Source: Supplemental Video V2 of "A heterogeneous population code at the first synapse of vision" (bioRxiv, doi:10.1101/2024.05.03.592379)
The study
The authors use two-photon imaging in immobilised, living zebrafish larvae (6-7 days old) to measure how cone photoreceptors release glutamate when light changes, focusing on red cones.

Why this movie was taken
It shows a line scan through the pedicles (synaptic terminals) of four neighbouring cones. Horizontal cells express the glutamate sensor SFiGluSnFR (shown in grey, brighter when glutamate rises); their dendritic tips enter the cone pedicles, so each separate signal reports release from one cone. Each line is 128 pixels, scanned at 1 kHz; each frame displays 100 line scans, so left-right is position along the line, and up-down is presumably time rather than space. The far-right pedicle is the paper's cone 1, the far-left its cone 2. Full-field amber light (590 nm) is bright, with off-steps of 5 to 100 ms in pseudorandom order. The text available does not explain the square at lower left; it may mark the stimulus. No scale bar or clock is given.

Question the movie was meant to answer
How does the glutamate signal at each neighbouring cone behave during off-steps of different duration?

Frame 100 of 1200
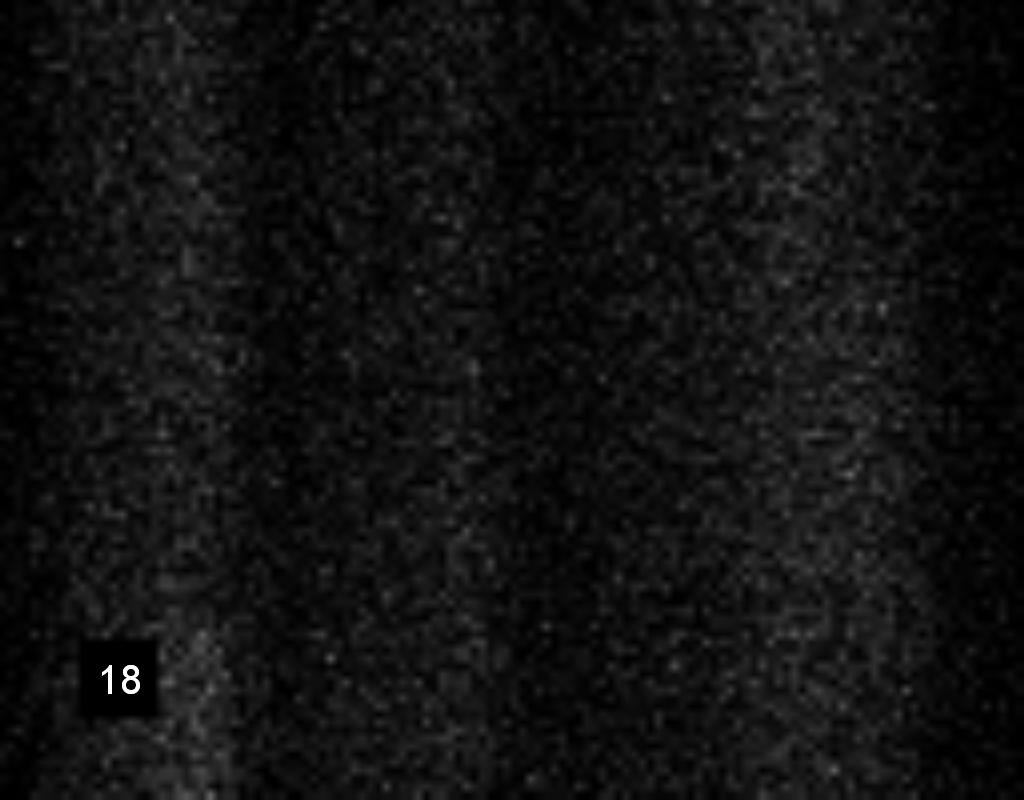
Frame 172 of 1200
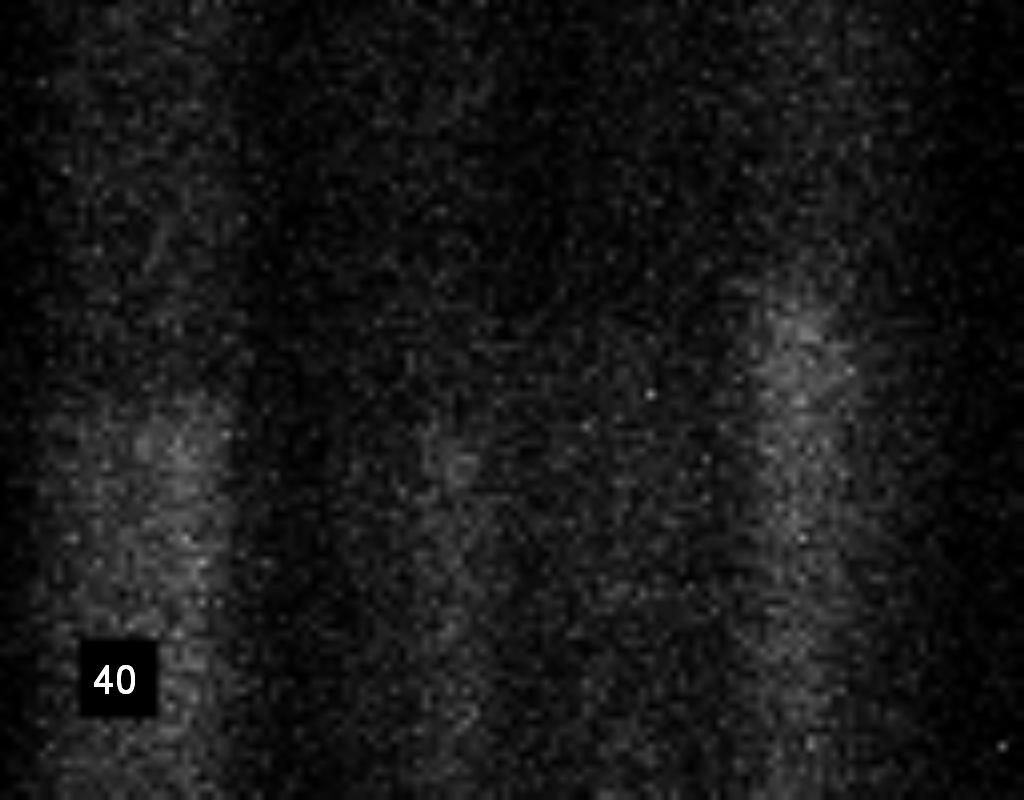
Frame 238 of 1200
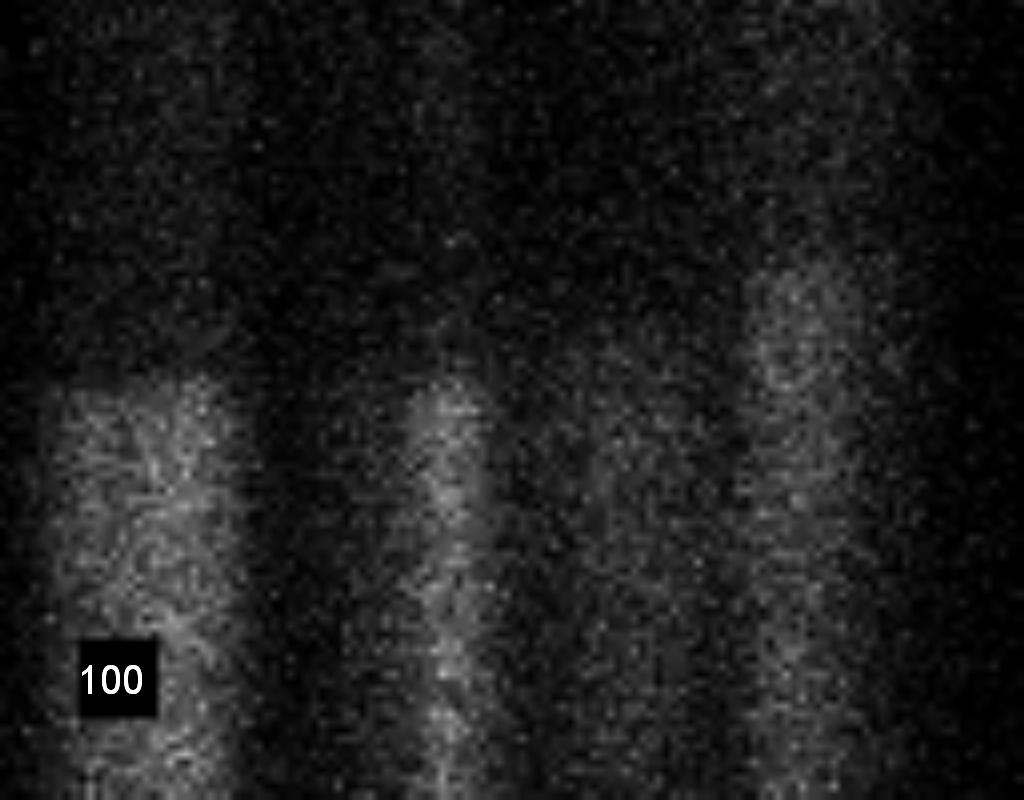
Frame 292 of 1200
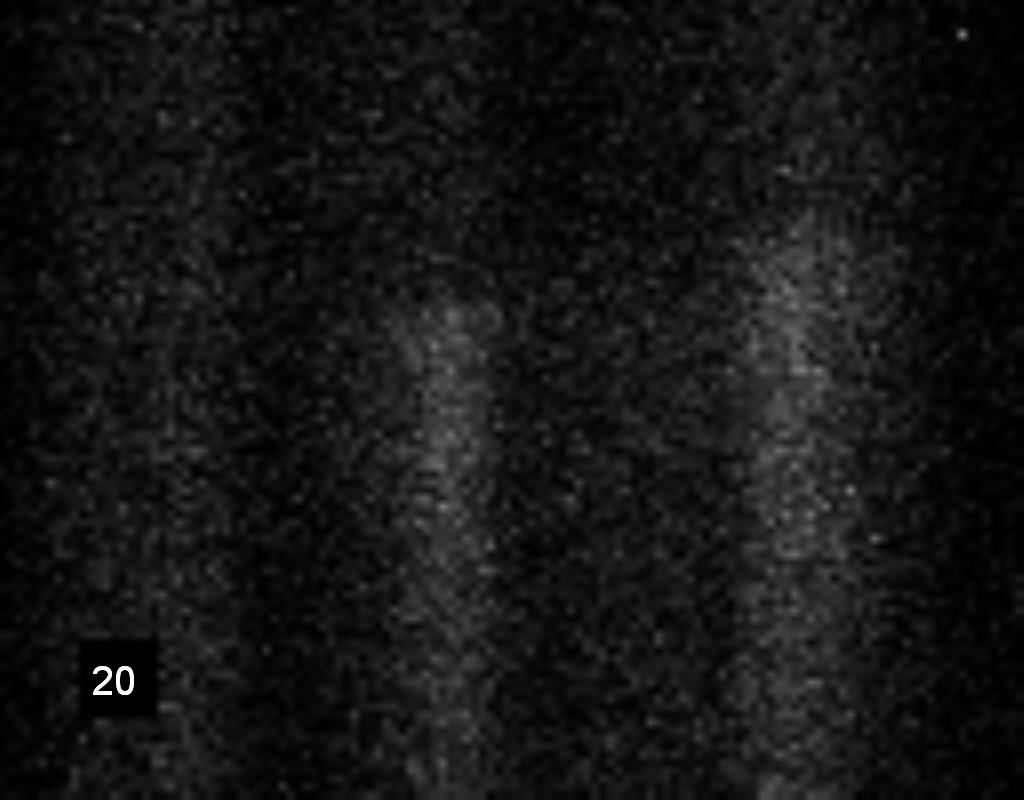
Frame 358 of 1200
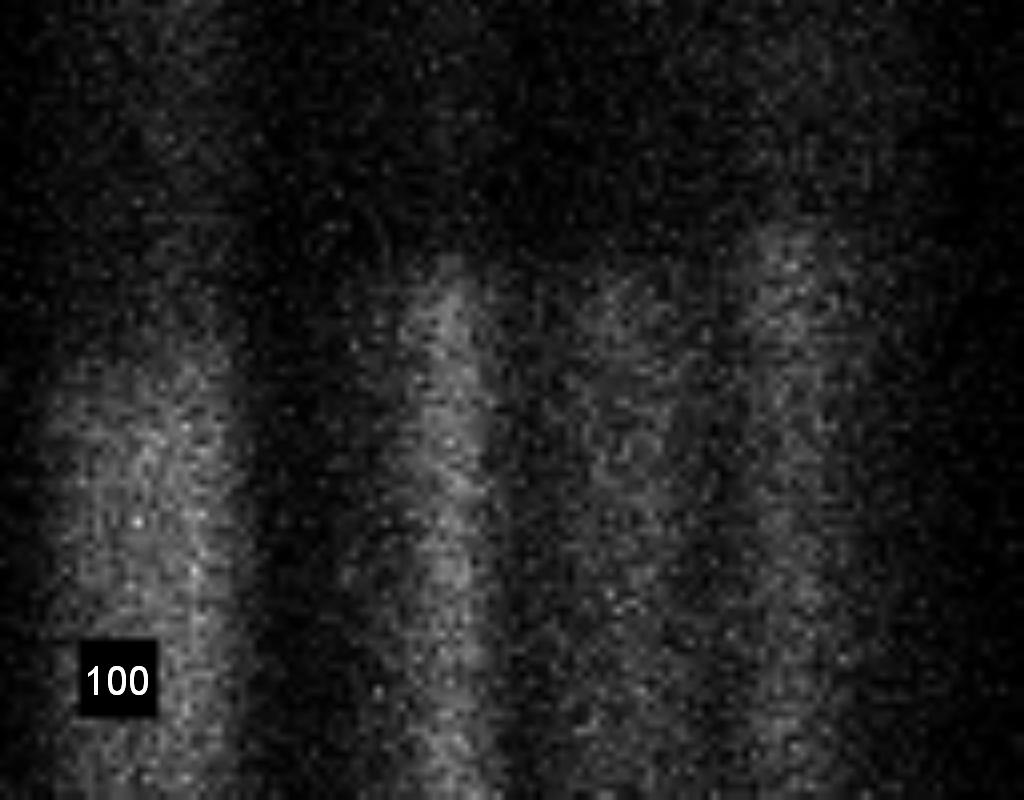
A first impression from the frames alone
Single cones fire isolated bursts while light should suppress them. Seen: cone 2 brightens alone in the light-on block at 1095, and alone and late after steps of 5-12 ms (460, 548, 832). At 650 the middle cone beside cone 2 is already bright at the top of a 5 ms block and fades, which is earlier than any dark-evoked onset (about line 24 or later). Notes record light-on bursts at 451 and 635. Confinement to one pedicle argues against laser or scanner noise. Inference: chance calcium-channel opening triggers a synchronised multivesicular burst, a false positive in the cone's output. Cone 1 and its neighbour show none as clear, although cone 1 is the easiest to trigger, so light-evoked threshold and spontaneous rate seem to separate.

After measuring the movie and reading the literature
Some lit cones leak small, random glutamate bursts
In bright light meant almost to silence them, three of the five red cones examined in two fish-eye recordings still released small glutamate bursts at scattered moments, one terminal at a time; the cause was not tested.

Bright amber light hyperpolarises red cones and should nearly stop glutamate release. The tests that would show why bursts persist (calcium-channel block, long steady light, quantal calibration) cannot be run on these movies, so cause is untested. The one extra claim I tried to generalise, release from part of a pedicle, failed to repeat in two other cones.

What is seen is solid. In 275 light-on frames, cone 2 (right part) gave 9 and the middle cone m1 gave 11 upward steps above 4.7 SD, with no downward steps that large; columns between pedicles gave none. With the whole width of cone 2 the excess is smaller, 6 up against 1 down. Events rise fast, decay slowly and leave other pedicles unchanged. Timing is scattered and follows steps of 5 to 50 ms. The V1 red cone gives 12 up against 1 down above 4.5 SD, and one event in late steady light. In total 3 of 5 red cones show events, so I infer residual spontaneous release.

In cone 2, 6 of 10 light events lie off the whole-pedicle profile, five to the right and one to the left. Red cones have 1-3 ribbons, and Fig S2A shows two sensor spots in one terminal, so single-site release is plausible. Against it: 0 of 14 events in m1 and 1 of 16 in V1 are off-profile, though with little power; two abutting pedicles are possible; and about 9 of 15 weak evoked responses in cone 2 are off-profile too, so locality may mark small responses rather than spontaneous ones.

The first reader's mechanism is unsupported. Nothing here distinguishes one vesicle from many, and in rods the spontaneous events at hyperpolarised voltage are single vesicles, with multivesicular events not observed in cones. The link between threshold and spontaneous rate is not established: cone 1's silence has little power (10% detection at 30% evoked size), m2's rather more (75%). Some late cone 2 events after 12 ms steps may be jittered evoked release.

The paper plots these deflections in Fig 2A and C but I found no comment, and it calls suppression complete or almost complete. Spontaneous cone events under saturating light are known from salamander (PMC3084219). What remains new is their assignment to identified cones in a living fish and a possible single-site origin in one of them.

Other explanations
1. Photon, laser or scanner noise: does not explain the large events (0 downward steps above 4.7 SD in m1 or right cone 2, none in gaps, none shared); <0.03 for those. Smaller ones are mixed with noise (10 up/3 down; V1 16 up/6 down at 4 SD).
2. Delayed rebound after a dark step: unlikely, 0.05. Steps of many lengths precede events, timing is scattered, one occurs in late steady light in V1.
3. Weak or jittered evoked release: plausible for late cone 2 events after 10-12 ms steps (633, 833, 969, 1129). Fig 3H gives jitter near 20 ms for short steps. It does not fit events 200-300 ms after the step.
4. Small voltage fluctuation or horizontal-cell feedback as trigger: not testable; 0.15.
5. Cone 2's profile is two abutting pedicles: live, 0.3 for the one-site claim. Fig 2B shows a lobe beside cone 2. Halves correlate at r=0.85 at 20 ms, but distinct pedicles m1 and m2 correlate at 0.87, so this does not decide it.
6. Spill-over from an out-of-plane green cone releasing in light: 0.05; no neighbour rises.

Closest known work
Nearest: PMC3084219 (opened, passages): salamander cone to horizontal/OFF bipolar recordings; spontaneous mEPSCs from neighbouring cones (59 Hz summed) under a saturating background light applied to suppress them. Same: release persists in bright light. Differs: ex vivo, electrical, not assigned to one cone.
PMC8032395 (opened, passages): mouse rods at -70 mV release single vesicles at about 1/s, Poisson, attributed to calcium-independent fusion or chance channel openings; multivesicular events occur near -40 mV, almost vanish with slight hyperpolarisation, and were not observed in cones. This argues against assuming multivesicular bursts in lit cones.
PMC5504102 (opened, passages): ribbons in one salamander cone differ in calcium activation and can act independently. Calcium, not glutamate.
PMC8318593: search listing only, not opened.
Left as new: optical events assigned to identified red cones in vivo in light, and their off-profile position in one cone.

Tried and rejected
Shared laser or scan steps: none. Fixed delay: none found. Threshold versus spontaneous rate: not established; injected events of 30% evoked size are detected in cone 1 only 10% of the time (50% size: 82%), against 75% in m2 and 90% in m1. My first locality figure (four events, L/R 0.09-0.25 against 0.58-0.89 in 55 strong trials) used events picked by a right-side detector and is biased; the unbiased test gave 6 of 10. "Local in light, whole terminal in darkness" was too broad: about 9 of 15 weak responses to 16-30 ms steps are also off-profile. Locality in m1 (0 of 14) and V1 (1 of 16): not seen. Left-right correlation as proof of one pedicle: uninformative. First spatial profile was contaminated by the stimulus square, redone. Green cone in darkness, V1: nothing above 4.5 SD in 60 frames. The injection null adds no extra shot noise, so its ranges are somewhat narrow.

